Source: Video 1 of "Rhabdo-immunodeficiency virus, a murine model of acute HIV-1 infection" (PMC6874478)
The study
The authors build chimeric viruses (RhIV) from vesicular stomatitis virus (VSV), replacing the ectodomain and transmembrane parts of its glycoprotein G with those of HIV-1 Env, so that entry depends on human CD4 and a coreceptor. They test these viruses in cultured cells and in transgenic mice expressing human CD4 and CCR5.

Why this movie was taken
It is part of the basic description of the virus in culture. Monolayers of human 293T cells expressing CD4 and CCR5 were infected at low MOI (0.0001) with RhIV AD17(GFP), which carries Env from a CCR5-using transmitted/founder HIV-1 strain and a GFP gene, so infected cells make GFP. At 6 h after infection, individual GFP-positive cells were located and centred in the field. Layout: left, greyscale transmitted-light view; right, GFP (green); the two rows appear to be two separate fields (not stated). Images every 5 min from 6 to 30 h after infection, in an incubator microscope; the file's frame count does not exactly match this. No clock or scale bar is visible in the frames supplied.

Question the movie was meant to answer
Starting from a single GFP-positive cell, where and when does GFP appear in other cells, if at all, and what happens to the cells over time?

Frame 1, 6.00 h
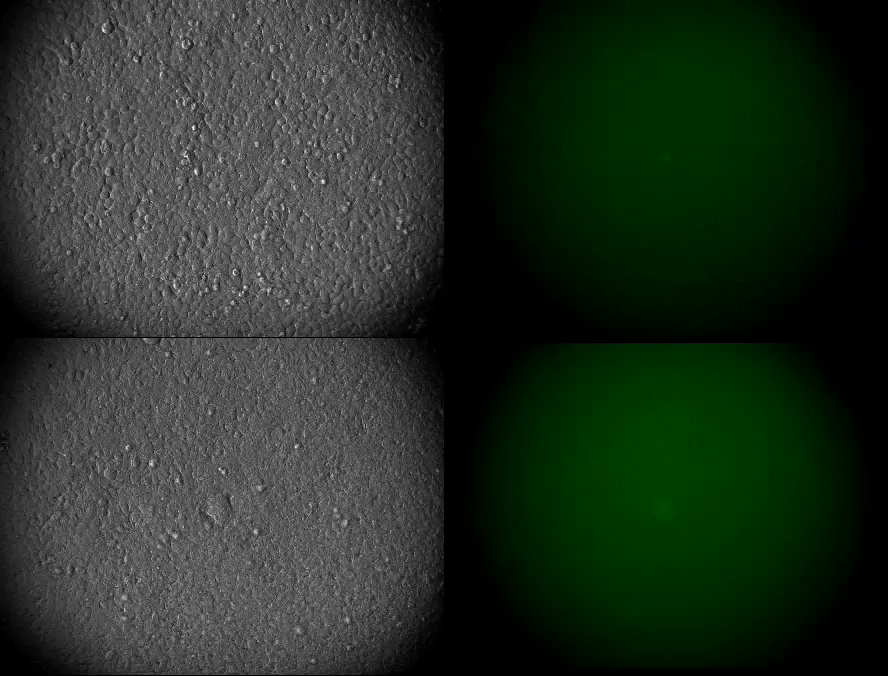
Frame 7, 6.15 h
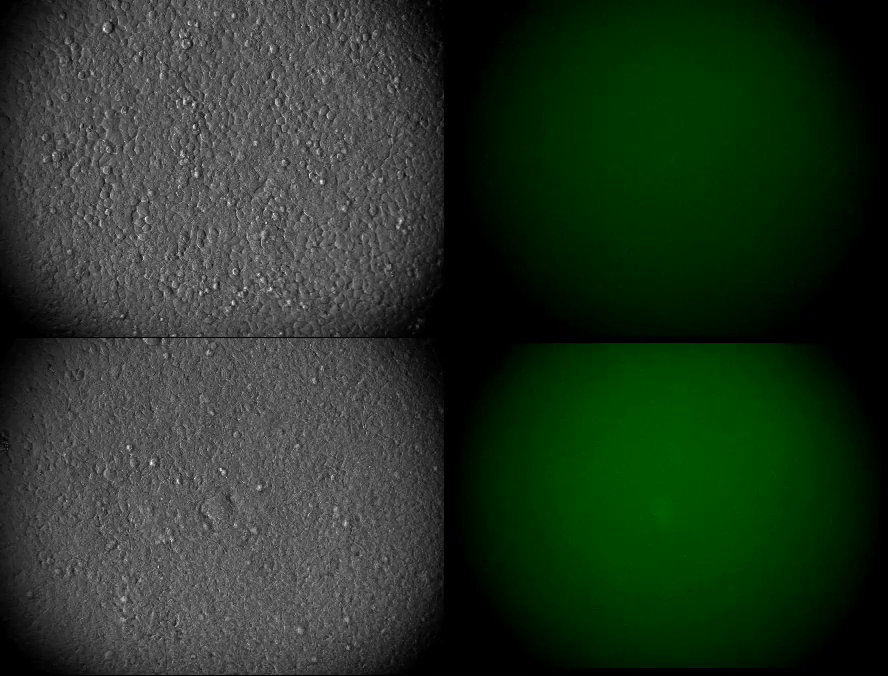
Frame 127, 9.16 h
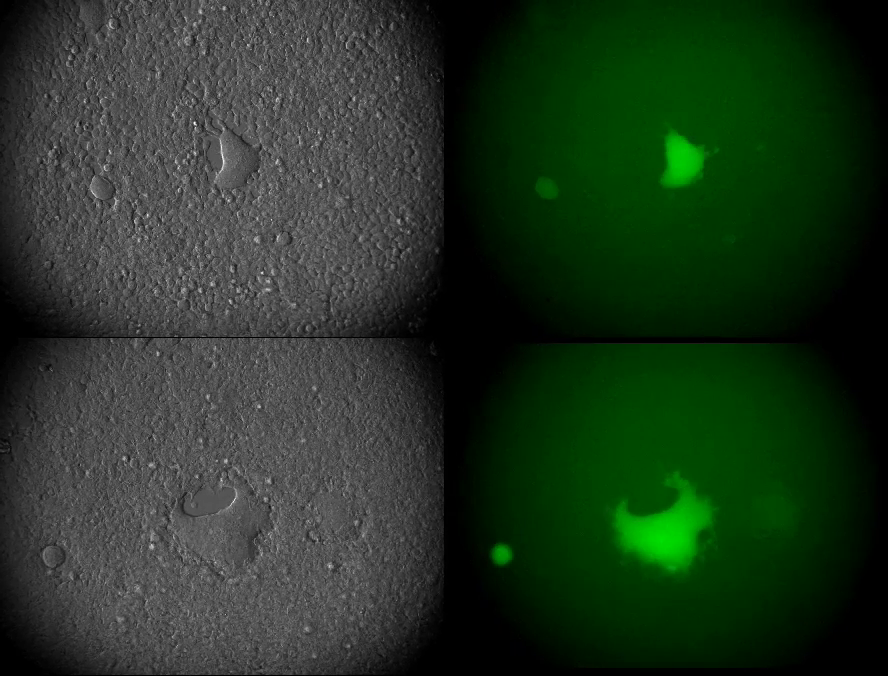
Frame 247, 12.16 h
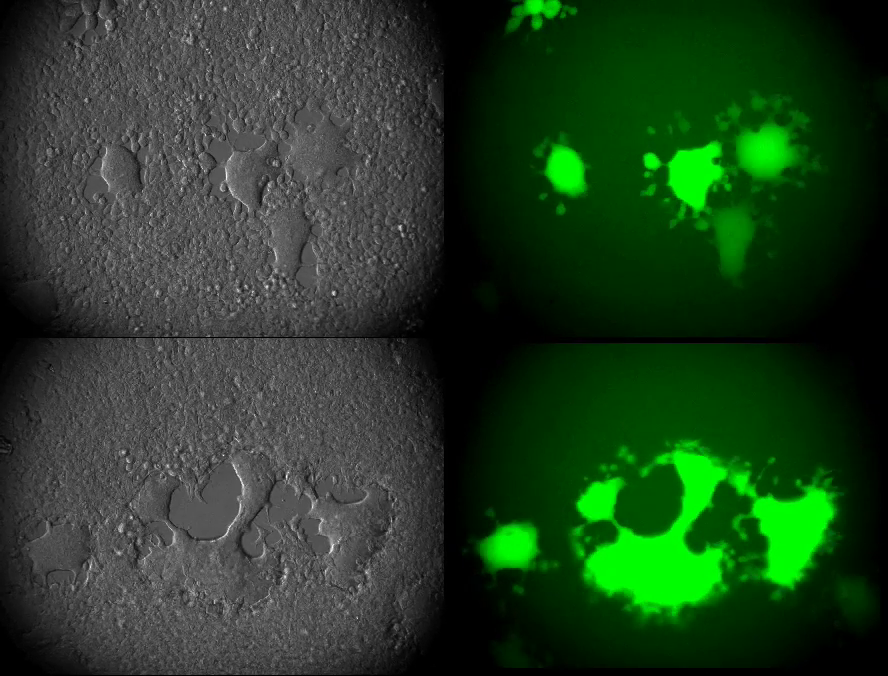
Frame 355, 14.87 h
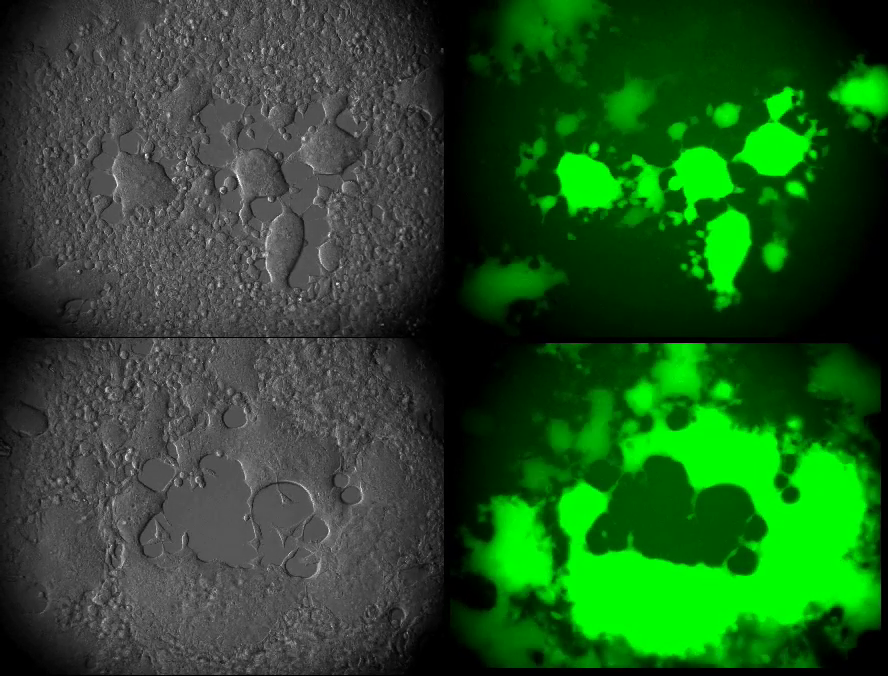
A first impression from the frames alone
Fusion dilutes GFP before viral expression restores it, giving a sawtooth of brightness. Seen: the compact body dims as it broadens at about 7.3-7.6 h, then brightens. It does so again at about 10.2-10.7 h and is bright by 12.16 h. The earlier notes found that summed GFP changed little or rose modestly while area at least doubled. The bright upper-left cluster of the upper field also becomes a wider, dimmer, speckled patch and later recovers. Inference: Env fusion pours GFP into uninfected neighbours faster than it is made, so GFP intensity understates the extent of infection just after fusion. Known: Env fuses cells carrying CD4 and a coreceptor.

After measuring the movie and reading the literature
Infected cells dim as they fuse, then brighten
In one of five glowing virus-infected patches measured, the glow twice became fainter as the patch suddenly spread into its neighbours and then brightened again, most likely because merging cells shared the glowing protein, though merging itself was not directly tested.

Whether fusion causes the dimming was not tested: this movie has no second dye, no fusion inhibitor, no CD4-negative cells and no depth, and my texture test for lost cell borders came out negative. What can be tested is whether a spreading focus really dims and recovers.

One of five foci does so twice. In the lower-left focus a small bright cell fades from 42 to 18 above background at 7.3-7.7 h as its patch widens; the signal is near noise and its sum dips 17% before rising. It rounds into a dome whose half-maximum area stays at 263-279 px from 8.0 to 9.8 h while brightness rises about tenfold. Near 10 h the dome collapses. By 10.9 h half-maximum area is about eight times larger. The core falls from 148 to 38 as the surrounding ring rises from 1 to 26; both then climb to 170 and 72 by 12.2 h. Total GFP in a fixed aperture rises throughout and blank apertures stay flat. So in this event GFP was spread out, not lost.

The other cases are weaker. The upper-left cluster dims at 11.9-13.1 h, but its measured sum falls by a quarter, it is cut by the frame edge, and it is bright again only at 16-17 h, not by 13.5 h. Two foci grow without a dip; upper-centre is saturated, so a dip could be hidden, and its mean does fall from 108 to 64. The sawtooth is thus not general here.

Sharing of GFP by fusion is the likeliest cause (0.82 for the clean event, inferred). Flattening of the rounded body is the main rival (0.13). Spots that looked detached were mostly joined to the body when measured, so they no longer count strongly against it. The better argument is size: spreading the same body over the final area would leave a film about a tenth of a cell thick, an estimate that assumes its shape.

The source paper reports syncytia and cell-cell spread but no intensity trace. The nearest paper opened shows that recipient cells make over 90% of GFP in VSV-Spike syncytia; GFP flow into neighbours is known for measles. What is left is a single-focus record of dimming and recovery, a new case of a known kind. The practical caution, that brightness per pixel can understate infected area just after sudden spread, holds for that focus.

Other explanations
1) Rounded body flattening or crawling out without new fusion, 0.13: for, the dome collapses in transmitted light, sum would be conserved, no detached signal to speak of, texture test negative; against, the implied layer is very thin, and the whole patch later reaches high brightness at the larger size. Likely contributes in any case. 2) Leakage, lysis or death, 0.02 for the second lower-left dip: sum rises throughout. Not excluded for upper-left, where the measured sum fell by a quarter; frame clipping is simpler. 3) Lamp, focus, bleaching or display scaling, 0.02: blanks and background scale show no step; display saturation limits the sums but cannot make the core dim while the ring brightens. 4) Neighbours infected separately and turning on together, 0.01: would not dim the core.

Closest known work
NEAREST OPENED: PMC13500464, VSV-GFP bearing SARS-CoV-2 Spike: emetine block of donor cells shows over 90% of GFP made in syncytia comes from recipient-cell ribosomes. Same: VSV reporter, fusion adds cytoplasm, expression follows. Differs: Spike in Vero cells, foci pooled; no dim-and-recover trace in the passages read. PMC6879720 (opened): cites cytosolic GFP flowing rapidly from measles-infected into adjacent airway cells; no syncytium, no sawtooth. PMC4690882 (opened): HIV-1 T-cell syncytia; sudden fluorescence gain in recipients during virus transfer; no donor dilution in passages read. PMC5823155 (opened): only a short text, no dilution passage. PMC7767094 (not opened, abstract): review, fusion merges cytoplasm. PMC6409518, PMC4162551, PMC7757661 (not opened): VSV with HIV Env, no such imaging in the abstracts. LEFT AS NEW: a per-focus record of dimming and recovery for an Env syncytium, in one focus.

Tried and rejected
Transmitted-light texture: no fall, slightly up (0.15 to 0.18-0.19), against or uninformative. Detached-spot count: only one spot at two times, so detached spots are no longer used as main evidence. Pixel-wise drop map: dominated by retraction and moving borders after 14 h, not used as a count. First background fit unstable at frames 205-225, replaced. Growth of total GFP: absolute rate up from 54k/h (9.4-10.0 h) to 285k/h (11.6-12.0 h), but relative rate falls from 0.89 to 0.65 and returns only to 0.92 per h, so no clear boost from fusion. Frames may be interpolated (about 3.3 per stated 5 min), so no finer timing is claimed. Last search refused for budget, so literature cover of bursts is incomplete.

